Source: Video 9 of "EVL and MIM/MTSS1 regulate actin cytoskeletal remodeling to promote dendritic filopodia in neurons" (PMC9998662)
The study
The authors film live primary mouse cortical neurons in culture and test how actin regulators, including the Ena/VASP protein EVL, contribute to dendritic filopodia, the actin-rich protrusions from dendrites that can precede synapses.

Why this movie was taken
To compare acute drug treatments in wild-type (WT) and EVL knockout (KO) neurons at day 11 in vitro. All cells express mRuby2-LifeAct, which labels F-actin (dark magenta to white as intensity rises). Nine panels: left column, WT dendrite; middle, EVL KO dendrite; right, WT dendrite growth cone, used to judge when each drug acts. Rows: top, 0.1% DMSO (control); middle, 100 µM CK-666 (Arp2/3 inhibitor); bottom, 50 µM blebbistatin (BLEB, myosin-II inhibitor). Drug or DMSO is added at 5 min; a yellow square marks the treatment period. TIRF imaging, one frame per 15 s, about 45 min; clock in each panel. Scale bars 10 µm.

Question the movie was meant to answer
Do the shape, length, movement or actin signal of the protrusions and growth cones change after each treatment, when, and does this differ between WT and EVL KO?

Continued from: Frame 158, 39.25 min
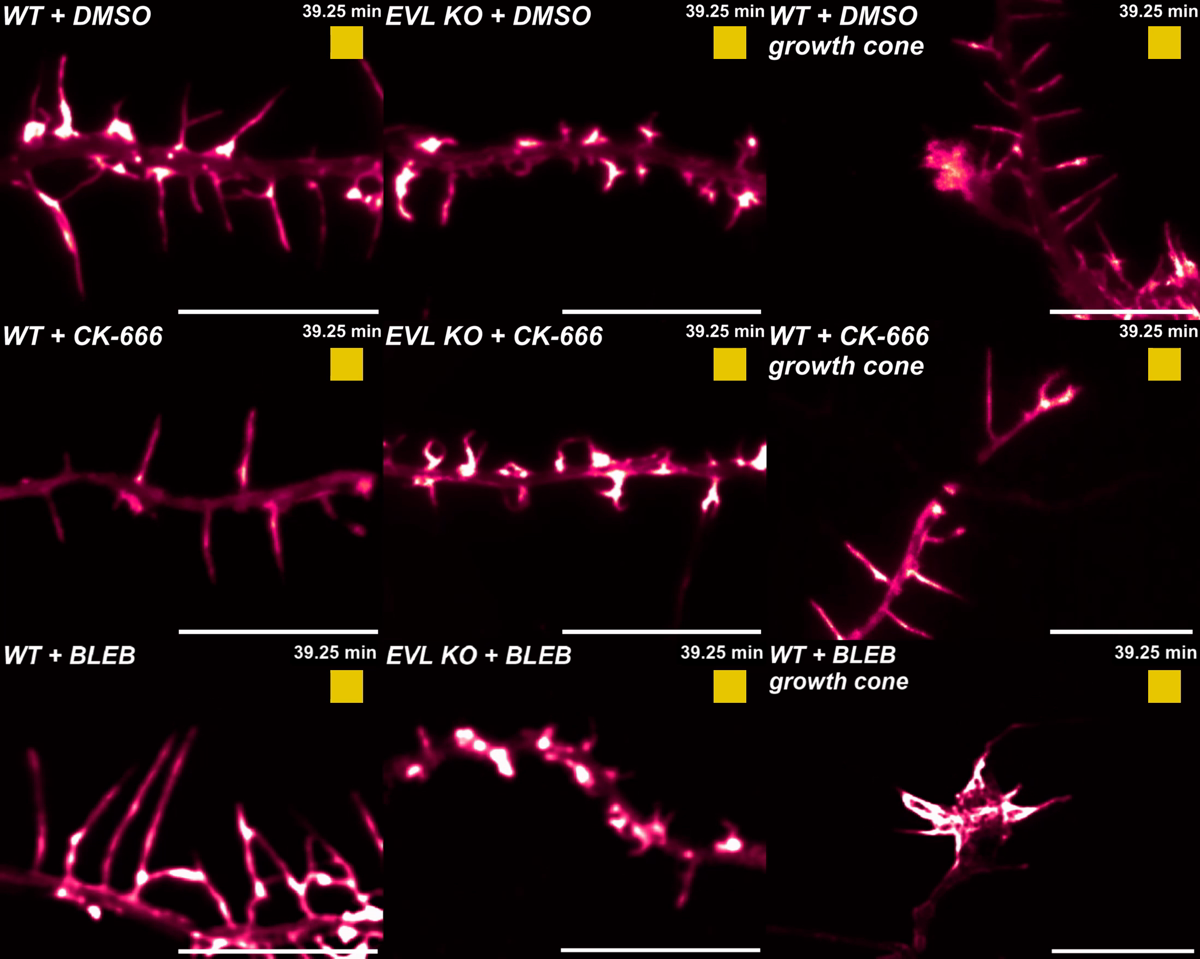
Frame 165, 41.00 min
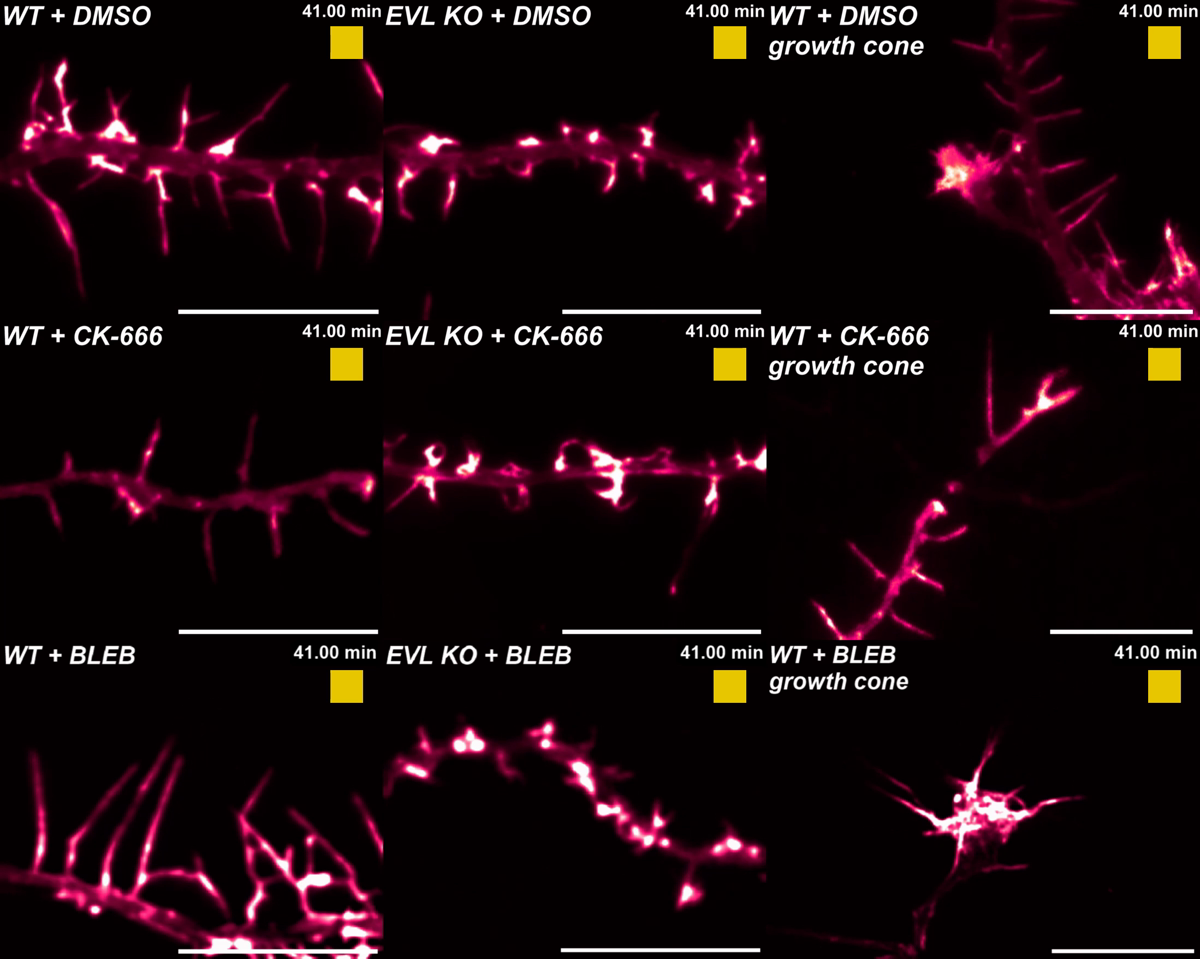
EVL KO under CK-666 builds a second linear protrusion. A clump at the far end of the dendrite from the long process sends out a thin, straight filopodium that appears at 39.75-40 min and is over 2 µm long by 40.5 min, while its base stays dense. Two outgrowths from separate sites make linear elongation without EVL harder to dismiss as one odd protrusion. The long process withdraws by over 1 µm, gaining an F-actin spot at its tip, while nearby clumps consolidate.

CK-666-treated WT dendrites gather dense actin again, so the shift toward linear filopodia is still not permanent. At one filopodium's base, F-actin collects by 40.5 min and then spreads into a scalloped, triangular patch. Its neighbour across the shaft fills with F-actin as it shortens, sends out a dim tip by 40 min, and ends about 1 µm shorter. Local actin content and length remain separable. The growth cone still has only a fork.

Under blebbistatin, an EVL KO process packs actin into a spine-like head without growing. In WT, the longest filopodium shortens about 1.5 µm, a neighbour grows about 1 µm after its base flares, and a branch tip extends then bends. The cone's side bundles collapse to mesh and clump before thin spikes return, with another cycle of gathering and bundling.

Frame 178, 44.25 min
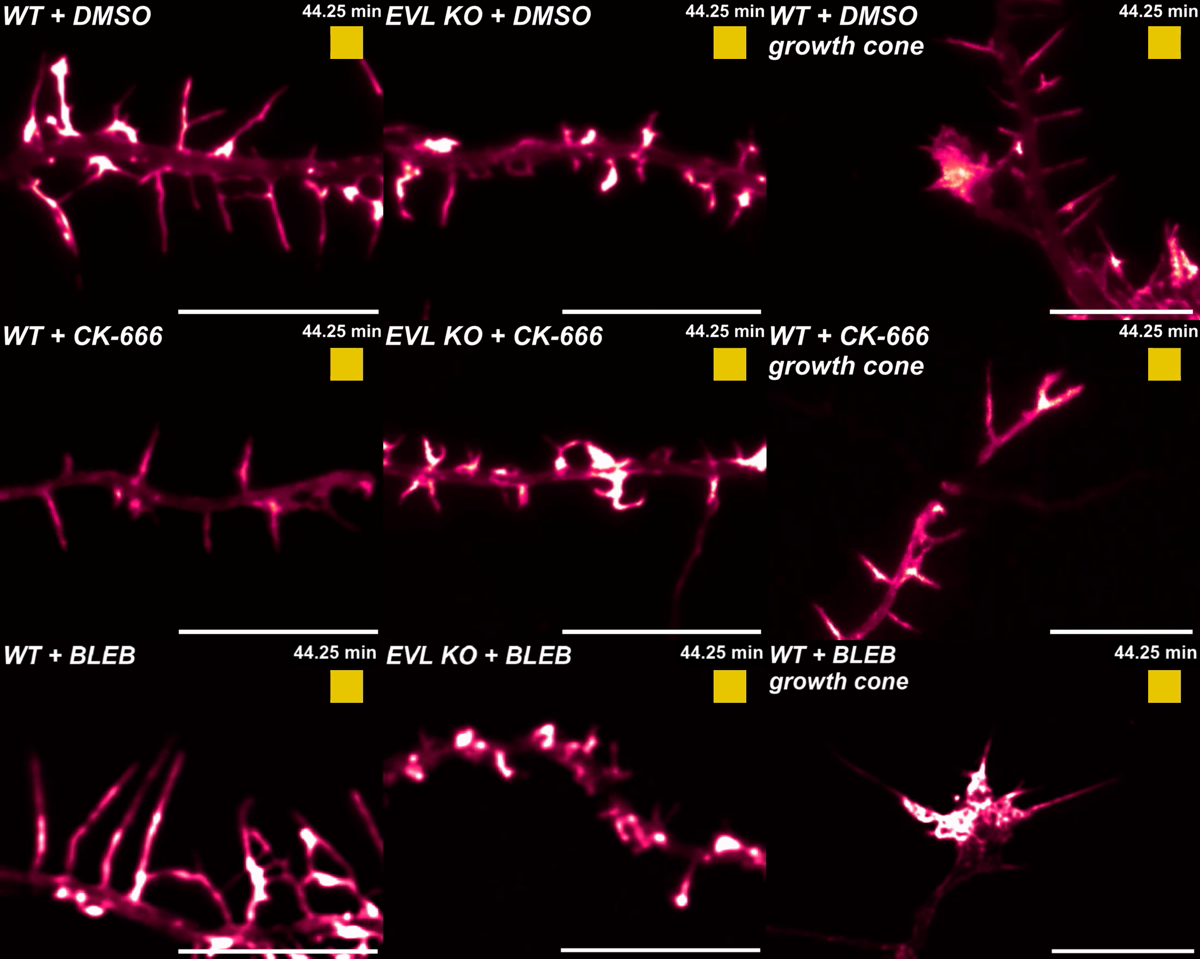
EVL KO neurons under CK-666 keep both linear outgrowths. The long process recovers its withdrawal, its dim tip again more than 7 µm from the dendrite and leaving the visible field, probably fed by soluble actin through other elongators such as formins. The second filopodium persists but shortens and bends. A nearby ring opens into a fork, but the arch gathers F-actin, so compact networks persist.

CK-666-treated WT disperses its triangular patch by 42.5 min. One filopodium gains over 1 µm between 42 and 42.5 min, then loses it by 43.25 min; two others shorten by about 1 µm. The cone's side branch retracts about 2 µm, and its end stays a fork of about 5 µm². That lasting narrowing is the strongest candidate drug effect here, although the DMSO cone is also somewhat smaller than at the start.

Blebbistatin-treated WT holds its long filopodia, but a branch tip vanishes after 43.75 min as F-actin fills its shaft. The cone extends both lateral spikes about 3 µm by 43.5-43.75 min while its body becomes mesh; one then fades while the other stays out. DMSO-treated WT retracts a filopodium about 2 µm, so turnover continues everywhere.

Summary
Dendritic filopodia balance actin assembly against disassembly and rearward flow, so F-actin content and length can vary separately. Before treatment, WT dendrites often carried long filopodia and EVL KO mostly short, F-actin-dense protrusions, with overlap. All cells were already remodelling, and DMSO cells kept growing and retracting filopodia by 1-3 µm throughout.

Under CK-666, WT clumps dispersed and re-formed repeatedly, becoming sparser after about 20 min; one stub became a filopodium of about 4 µm from 28.5 min. The cone kept its bulb until about 19.5 min, lost it by 20.75, rebuilt it at 23.25-24 and was forked from 24.5 min. EVL KO turned some clumps into loops and arches. One KO site grew a process of over 5 µm that collapsed (18-26 min), then a second from 36.5 min that exceeded 7 µm by 37.5 min; another site added a filopodium of over 2 µm at 40.5 min.

Under blebbistatin, WT filopodia lengthened and shortened locally, but four tall ones ended about 1 µm longer in the median. The cone cycled between mesh, clumps and spikes. One KO process stayed almost 3 µm long throughout.

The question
The movie answers partly. CK-666 gives the clearest change: the cone's F-actin-rich end falls from about 8 µm² before the drug to about 5 µm² after 26 min. This fits a loss of branched networks emerging about 15 min after addition, but it reversed once, and the DMSO cone also shrank, from about 13 to 10 µm². In sensory growth cones, partial Arp2/3 inhibition likewise gave transient lamellipodial retraction with recovery, and longer filopodia (PMC4713067). The WT dendrite's apparent dimming is not evidence: the same dendrite in the cone panel does not dim overall. Its dense clumps do become rarer relative to the shaft in both panels, though pulses persist.

EVL KO differs by forming loops and keeping dense bases, yet it makes the longest new process. Arp2/3 inhibition may therefore release linear growth even without EVL. Total clump signal cannot be compared between genotypes, because brightness in the KO panel is held nearly constant over time.

Blebbistatin probably favours longer protrusions. Median WT filopodium length rises from 4.2-7.6 µm before to 5.5-8.6 µm after 30 min, while three DMSO filopodia stay within 0.1 µm. Median cone spike length rises less than 0.6 µm, but brief surges (22, 25.5, 37.5, 43.5 min) pass anything in the 5 min baseline. With one cell per condition, genotype differences and onset times remain uncertain.

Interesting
1. Long KO processes under CK-666 are dim while the base stays dense, and one site grows twice. They may contain few filaments, elongated by formins, Mena or VASP from soluble actin; in fibroblasts, chronic Arp3 loss induces filopodia through FMNL formins (PMC7882613). Lifting out of the TIRF field could also dim them. The growth is clear, the mechanism a guess. Deplete these elongators in KO cells and image tips with a membrane marker in 3D.

2. EVL KO clumps under CK-666 open into rings and arches (33.5 min), and a WT arch persists under blebbistatin. Bundles may bend or join when tips do not advance freely. I am fairly sure of the shapes, less sure of the cause, since rings also appear in DMSO. Super-resolution or electron microscopy could distinguish fusion from overlap and show filament organization.

3. The blebbistatin cone repeatedly passes from clump to mesh to radial bundles, often within 2-5 min. This could be an actin assembly feedback cycle that needs little myosin-II activity, but remodelling began before treatment. Long baselines, washout and Arp2/3 or myosin reporters would test it.

